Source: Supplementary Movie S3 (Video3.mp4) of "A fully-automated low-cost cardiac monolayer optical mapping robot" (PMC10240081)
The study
The authors build a robot that handles fluids, stimulates electrically and optically maps cardiac cell monolayers in 35 mm dishes inside a 37°C incubator, with four cameras below the dishes. They test it on rat and human cardiomyocytes.

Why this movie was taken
It is a proof of principle with cardiomyocytes derived from human embryonic stem cells (ESI-17) that express ASAP1, a genetically encoded fluorescent voltage indicator. Four circular monolayers are shown side by side, labelled "3Hz pacing", "Rotor", "Spontaneous" and "Fibrillation". The black box with a white pulse symbol at the right of the first dish marks the stimulation site. Colours from red to yellow show the ASAP1 voltage signal, probably as normalized intensity; no colour scale is given, and which colour means depolarized is not stated. Recorded at 400 frames per second; playback speed is not stated and there is no clock. The arrow marks 30 mm, about one dish width.

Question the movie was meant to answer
Can the system record electrical activity across whole human cardiomyocyte monolayers with this indicator, and how does activity spread over space and time in each dish?

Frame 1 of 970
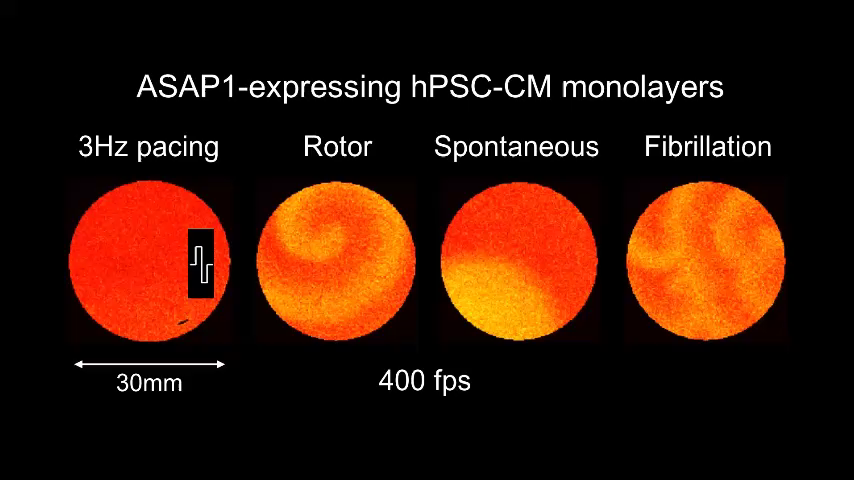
Each dish holds a sheet of human stem-cell-derived cardiomyocytes that gap junctions couple into one excitable tissue. When a cell fires, inward sodium and calcium currents depolarize it, current passing through the junctions brings its neighbours to threshold, and a refractory period follows that normally keeps the wave from turning back. ASAP1, a voltage sensor in the membrane, reports this; its raw fluorescence falls on depolarization, but the display may be inverted, so I take the brighter signal as probably depolarized. The experiment asks whether whole-dish imaging can tell apart waves with different origins.

The paced sheet is almost uniform, so most of its cells share one state, probably rest between beats; a faint rise along the rim beside the stimulation site could be a wave starting or ending. In the rotor sheet, the active band curls around a point off centre and its arm sweeps through the dish, as expected of re-entry, where a wave keeps re-exciting recovered tissue. The spontaneous sheet has one broad active region with a smooth, convex border against one edge, consistent with a local pacemaker site there. The fibrillating sheet is split into several curved bands, so excited and recovered cells lie interleaved. Directions of travel need later frames.

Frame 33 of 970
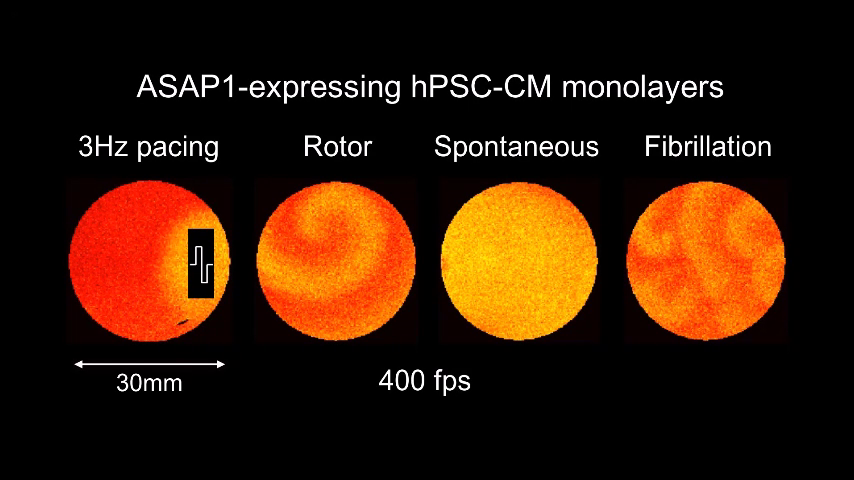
The stimulus has now captured the paced sheet: cells at the stimulation site fire first, and the active region grows away from them as a convex front into resting tissue. Since excitation starts here, the brighter signal almost certainly marks depolarization. The faint rim rise noted earlier preceded this wave, so it was not its onset.

The spontaneous wave crosses from its starting edge to the far rim, and the cells behind it stay depolarized until the whole dish is active. Their plateau therefore outlasts the crossing, probably held up by L-type calcium current. If each movie frame is one recorded frame, the front moves at roughly 20 cm/s, plausible for gap-junction-coupled human cardiomyocytes.

The rotor arm turns counterclockwise around its off-centre core and moves outward, supporting re-entry. Recovered cells follow each arm, so excitation is briefer there, probably because rapid re-excitation shortens action potentials. In the fibrillating sheet, several bands shift and curl separately, with no common source.

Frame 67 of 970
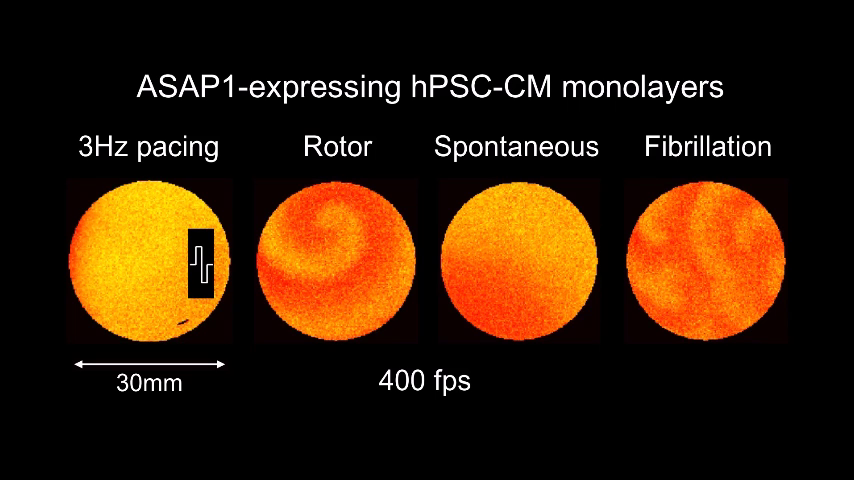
Excitation sweeps the paced sheet almost to the far rim, at a steady pace of roughly 20 cm/s if movie frames are recorded frames. The smooth front shows no obvious block. Nearly all cells are now depolarized together, so the excited stretch is about as long as the dish. Cells at the stimulation side are just beginning to dim, the likely first sign of repolarization.

The spontaneous sheet is recovering: cells at one edge repolarize first, and recovery spreads across about half the dish. This border is more diffuse than the paced front, probably because repolarization is a slow shift from calcium to potassium current, whereas the upstroke is abrupt. Recovery follows activation order.

The rotor keeps turning counterclockwise around its core, covering about two-thirds of a turn, which suggests a rate near 8 Hz. In the fibrillating sheet, no single centre organizes the bands; their inner ends curl around about five separate points that hold their places, four counterclockwise and one clockwise. This suggests several coexisting rotors more than wavelets wandering freely.

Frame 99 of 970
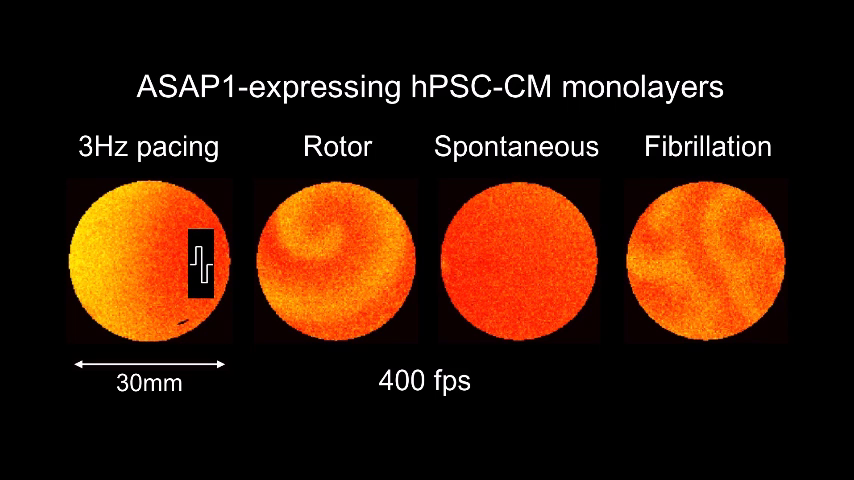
The paced sheet has finished activating and is now repolarizing. The front reaches the far rim early in this interval, then cells at the stimulation site recover first and recovery spreads to about half the dish. Because recovery follows activation order, action potential duration is probably similar across the sheet: if movie frames are recorded frames, mid-dish cells fall to half amplitude about 135 ms after firing. This leaves time for tissue to recover before the next 3 Hz stimulus. The broad border again fits gradual repolarization, probably by potassium currents.

The spontaneous sheet all but completes its recovery, and its pacemaker cells have not yet launched another wave.

The rotor's inner tip moves counterclockwise by about another two-thirds of a turn, again near 8 Hz, with the arm re-entering tissue just recovered. In the fibrillating sheet, arms from neighbouring rotors meet near the middle and merge, then a recovered stripe opens between them while another arm curls near the rim. Colliding waves cannot pass through each other, because each runs into the other's refractory tissue, so every rotor holds only its own territory.

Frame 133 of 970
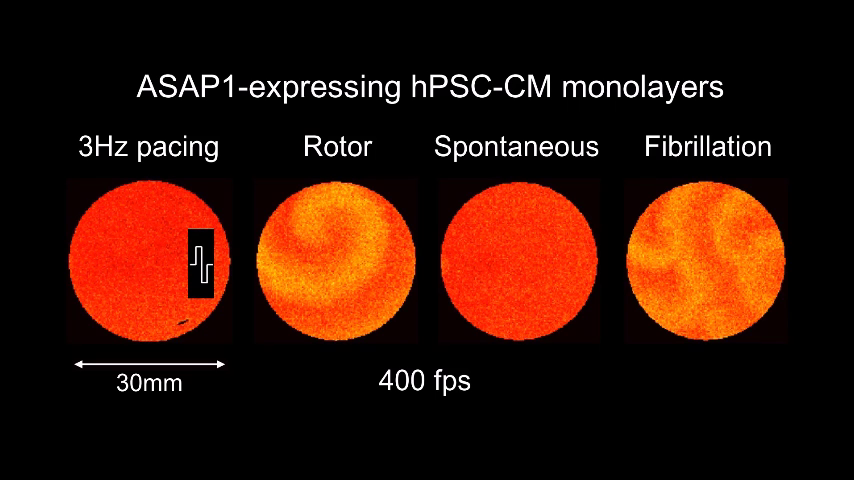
The paced sheet completes repolarization and its cells rest together. Recovery keeps moving away from the stimulation site; the last depolarized cells, along the far rim, fade by about frame 125. Recovery takes slightly less time to cross the dish than excitation did, so far-rim action potentials are only a little shorter than those near the stimulus. No new wave has started: if movie frames are recorded frames, 3 Hz stimuli fall about 133 frames apart, so the next is due soon and should meet excitable tissue.

The rotor's tip passes over its core and down the other side, another two-thirds of a counterclockwise turn, while its arm spreads outward. This steady rate, near 8 Hz, and the core's nearly fixed position suggest stable re-entry.

In the fibrillating sheet, hooked bands form on both sides, neighbouring bands partly merge, and a recovered gap then opens through the middle. The same five pivots persist through these changes, so the excitable gaps are re-entered along repeating paths. The spontaneous sheet stays at rest. Its pacemaker cells are probably depolarizing slowly toward threshold, although ASAP1 shows no ramp at the edge that fired first.

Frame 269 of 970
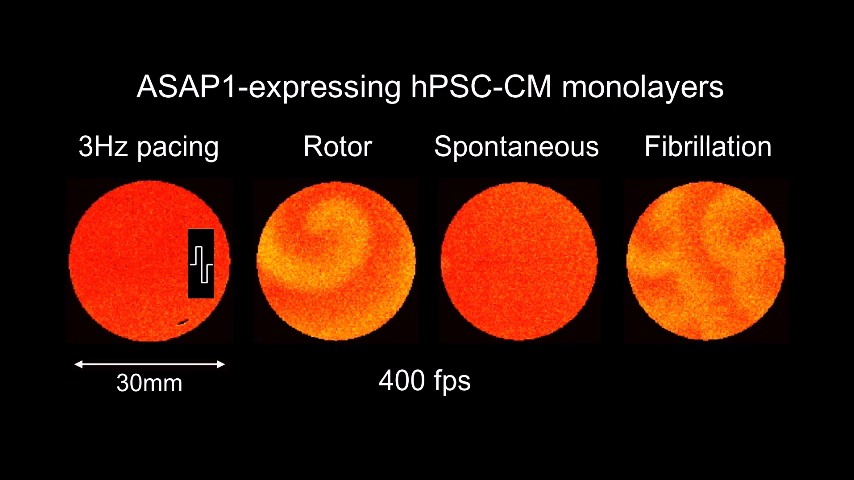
The paced sheet completes a second full beat. The stimulus recaptures rested cells, a convex front reaches the far rim by about frame 201, and recovery follows in the same order. The gap from the first wave fits the expected 133 frames, supporting one movie frame per recorded frame and 1:1 capture.

The spontaneous sheet also fires again: without a stimulus, cells at one edge excite the whole dish and recover first. Its front crosses mid-dish 167 frames after the previous one, so its pacemaker runs near 2.4 Hz, probably through slow diastolic depolarization of edge cells. That wave also travels at about 20 cm/s, so the two sheets conduct alike despite their different triggers.

The rotor returns to the same phase about every 49 frames (8 Hz) around a nearly fixed core. The fibrillating sheet repeats nearly the same bands slightly faster, about every 44 frames (9 Hz), because the same few rotors keep turning in it. One of them drifts about 2 mm inward from the rim while the others stay almost in place. This favours several fairly stable re-entrant circuits, with at least one not tightly anchored.

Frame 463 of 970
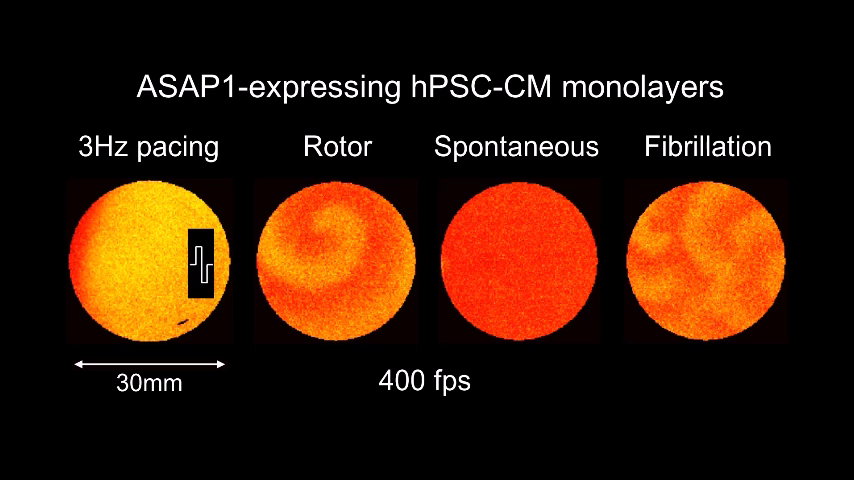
The paced sheet still follows its stimulus. Successive waves reach the same near-complete stage 133 frames apart, with the same convex front and the same recovery order. I see no block or beat-to-beat alternation, since mid-dish action potentials stay near 136 ms at half amplitude, so the cells probably regain most of their excitability between 3 Hz stimuli.

The spontaneous sheet fires a third time from the same edge. The whole dish is depolarized by about frame 366 and resting by about 440, so a stable pacemaker site near 2.4 Hz is likely.

The rotor's phase still repeats every 49 frames, about 8 Hz, around the same core. A cycle of roughly 123 ms is shorter than the paced action potential alone, so it leaves no room for one of that length plus rest. Its cells must fire shortened action potentials and probably recover incompletely, consistent with the weaker ASAP1 contrast, though display scaling could contribute.

The fibrillating sheet's bands recur every 44 frames, about 9 Hz, with small shape differences. The same five rotors persist, several shifting by a millimetre or so, which further favours fairly stable re-entrant circuits over randomly wandering wavelets.

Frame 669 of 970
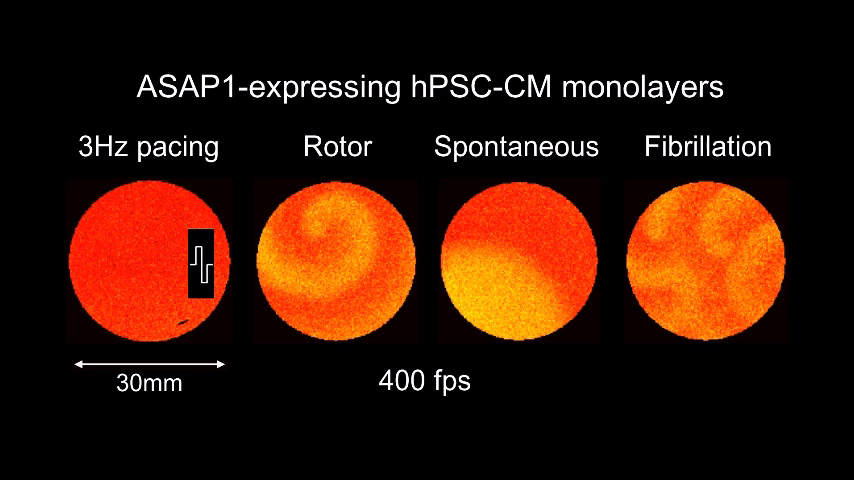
All four sheets hold their earlier rhythms. The stimulus again captures the paced sheet, with one convex front and recovery in the same order. The front crosses mid-dish at about 21 cm/s, supporting the earlier estimate. Cells near the stimulation site are about 80% repolarized 160 ms after firing, and the sheet is resting before its next stimulus. At 3 Hz, pacing outruns the spontaneous sheet's pacemaker, so it probably overrides any similar pacemaker cells here.

The spontaneous sheet completes another beat, and after roughly 100 frames of rest the same edge launches a new wave, now across about half the dish. This keeps the rate near 2.4 Hz and favours a fixed pacemaker site.

The rotor repeats every 49 frames, 8 Hz, and the fibrillating sheet every 44, 9 Hz. The rotor's core stays within about a millimetre or two of its earlier place. The fibrillating sheet keeps its five rotors, but the one that began nearest the rim continues to creep inward by another 1-2 mm. The small steady difference in rate suggests that tissue in the fibrillating dish recovers slightly sooner, or that its circuits are shorter.

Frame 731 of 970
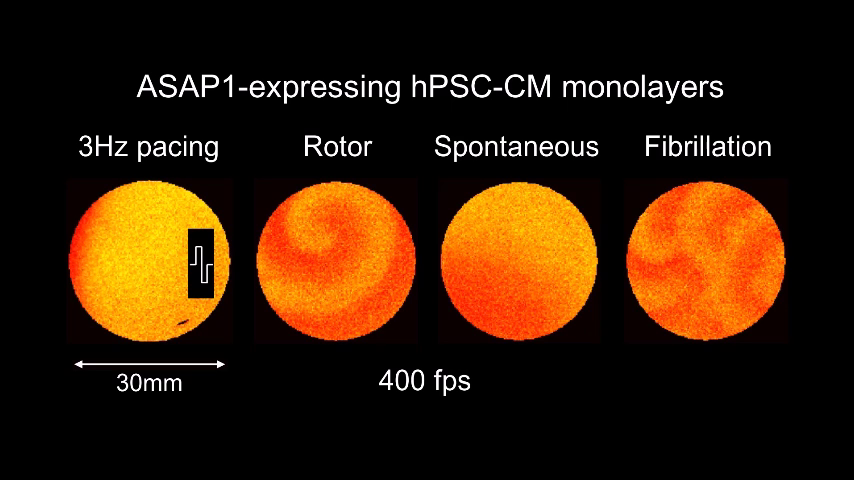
Two sheets now show the action potential cycle at opposite stages. In the paced sheet, the stimulus captures resting cells around frame 690 and the front crosses to near the far rim by 731 at a steady 20-21 cm/s. This wave arrives on schedule for 3 Hz, so capture remains 1:1. The ASAP1 signal keeps rising for some distance behind the front, probably reflecting sensor kinetics or filtering more than a slow sodium upstroke.

The spontaneous wave activates its whole dish by about frame 700, when cells at its origin begin repolarizing. Recovery nears mid-dish a little over 60 frames after the front did, giving an action potential near 160 ms at half amplitude, about 15-20% longer than the paced cells' 136 ms. A longer pause before each beat probably lets the spontaneous cells' currents recover more fully and sustain a longer plateau, although these are different dishes.

The rotor stays anchored at about 8 Hz. The fibrillating sheet's bands again recur after about 44 frames, 9 Hz, around the same five pivots. Its bands lie closer together, about 10 mm against 13 mm for the rotor, as expected of circuits that turn faster and conduct a little more slowly.

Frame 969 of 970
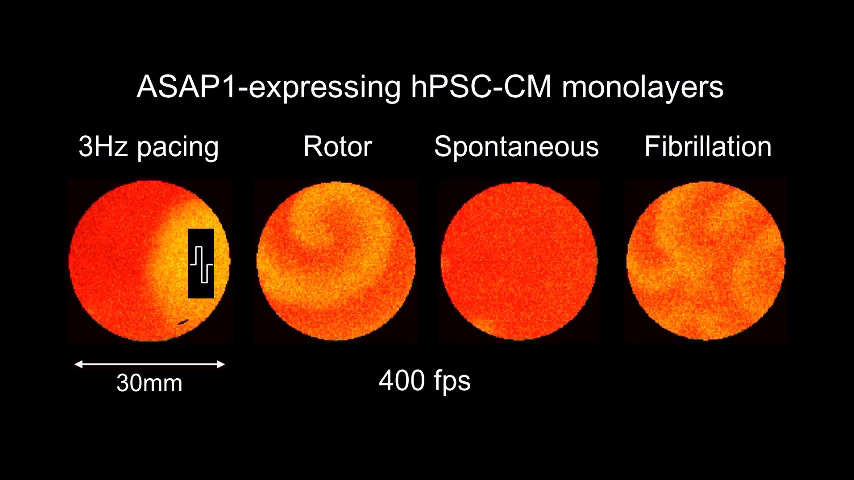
Each sheet keeps its own trigger to the end of the movie. The stimulus still captures the paced sheet 1:1: its front is near mid-dish at frame 837 and again at 969, 132 frames later, and advances at about 20 cm/s. Cells there are about 80% repolarized 160 ms after firing, so excitation would span about 3 cm, the width of the dish. A wave that long would leave little recovered tissue to re-enter.

The rotor therefore probably persists because its rapid cycle, still 49 frames (8 Hz), shortens action potentials and slows conduction, so its curled arm fits around the nearly fixed core. Its arms are about 13 mm apart, which at this rate means about 11 cm/s, half the paced speed.

The spontaneous sheet fires 164 frames after its previous beat, recovers, and is just brightening again at the same edge, probably the next pacemaker discharge. Its action potentials stay longer than the paced ones. The fibrillating sheet still turns at 9 Hz around five pivots, but two of them move: one slips about 3 mm along the side of the dish and another creeps further inward. Drift of this kind suggests functional rotors held by refractoriness rather than circuits pinned to fixed obstacles.

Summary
Gap junctions couple each cardiomyocyte sheet into an excitable tissue, where depolarized cells bring their neighbours to threshold and refractoriness normally stops waves turning back. Times assume one movie frame per recorded frame (2.5 ms), which the 3 Hz stimulus supports for the paced sheet and equal wave speed makes likely for the spontaneous one.

In the paced sheet, excitation leaves the stimulation site and crosses at about 20-21 cm/s. Seven beats reach the far rim about 133 frames (333 ms) apart, the first near frame 67 (0.17 s). Cells repolarize in activation order, to half amplitude after about 136 ms and by 80% after 160 ms, without alternation, and rest before the next beat.

The spontaneous sheet fires from one edge about every 166 frames (2.4 Hz), also at 20 cm/s, with action potentials 15-20% longer (about 160 ms at half amplitude).

In the rotor sheet, a wave circles a nearly fixed core counterclockwise every 49 frames (8 Hz), re-exciting recovering cells. In the fibrillating sheet, about five rotors, four counterclockwise and one clockwise, last the whole movie at 9 Hz and slowly drift.

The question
Yes for whole-dish recording: ASAP1 resolves activation and recovery across each monolayer, and each dish shows a distinct way of spreading activity.

Paced waves spread from the electrode (frame 969) until nearly the whole sheet is depolarized (67), then it rests (269). Spontaneous waves start at one edge (1, 669), and recovery follows the same path (67). The rotor's arm turns around one core (1, 67, 269, 669, 969). Fibrillation has no single source: arms of several rotors collide and divide the dish between them (67, 99, 463).

Absolute voltage is unavailable, and depolarized polarity is inferred from pacing. One clip per condition shows feasibility, not reproducibility. What holds the rotors in place, and brief wave breaks near the rim, remain unresolved.

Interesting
1. The rotor's arms lie about 13 mm apart, so at 8 Hz it conducts at about 11 cm/s, roughly half the paced speed. Its 123 ms cycle is shorter than the paced action potential, so action potentials must shorten there if the dishes are otherwise alike. Sodium channels left partly unavailable may slow conduction; in atrial-like sheets from human embryonic stem cells, faster pacing also slowed conduction, but optical action potential duration did not change (PMC5509676). Confident of the spacing, less of the cause. Test: pace one sheet at increasing rates, measuring speed and duration, then induce a rotor in it.

2. The fibrillating sheet is more orderly than its name suggests: the same five pivots persist for about 20 turns. Yet one drifts nearly 8 mm and another about 5 mm, so they are probably functional rotors, not circuits pinned to obstacles. Moderate confidence. Test: phase-map longer raw recordings, then stain for connexin-43 and fibroblasts under stationary and drifting pivots.

3. Spontaneous beats repeatedly start at the same edge, suggesting a fixed pacemaker region, although ASAP1 shows no slow ramp there before the upstroke. Confident about the site, unsure why: nodal-like cells may cluster there, or the rim may offer less electrical load. Test: block HCN channels with ivabradine, stain for HCN4, or ablate that edge and see whether the origin moves.

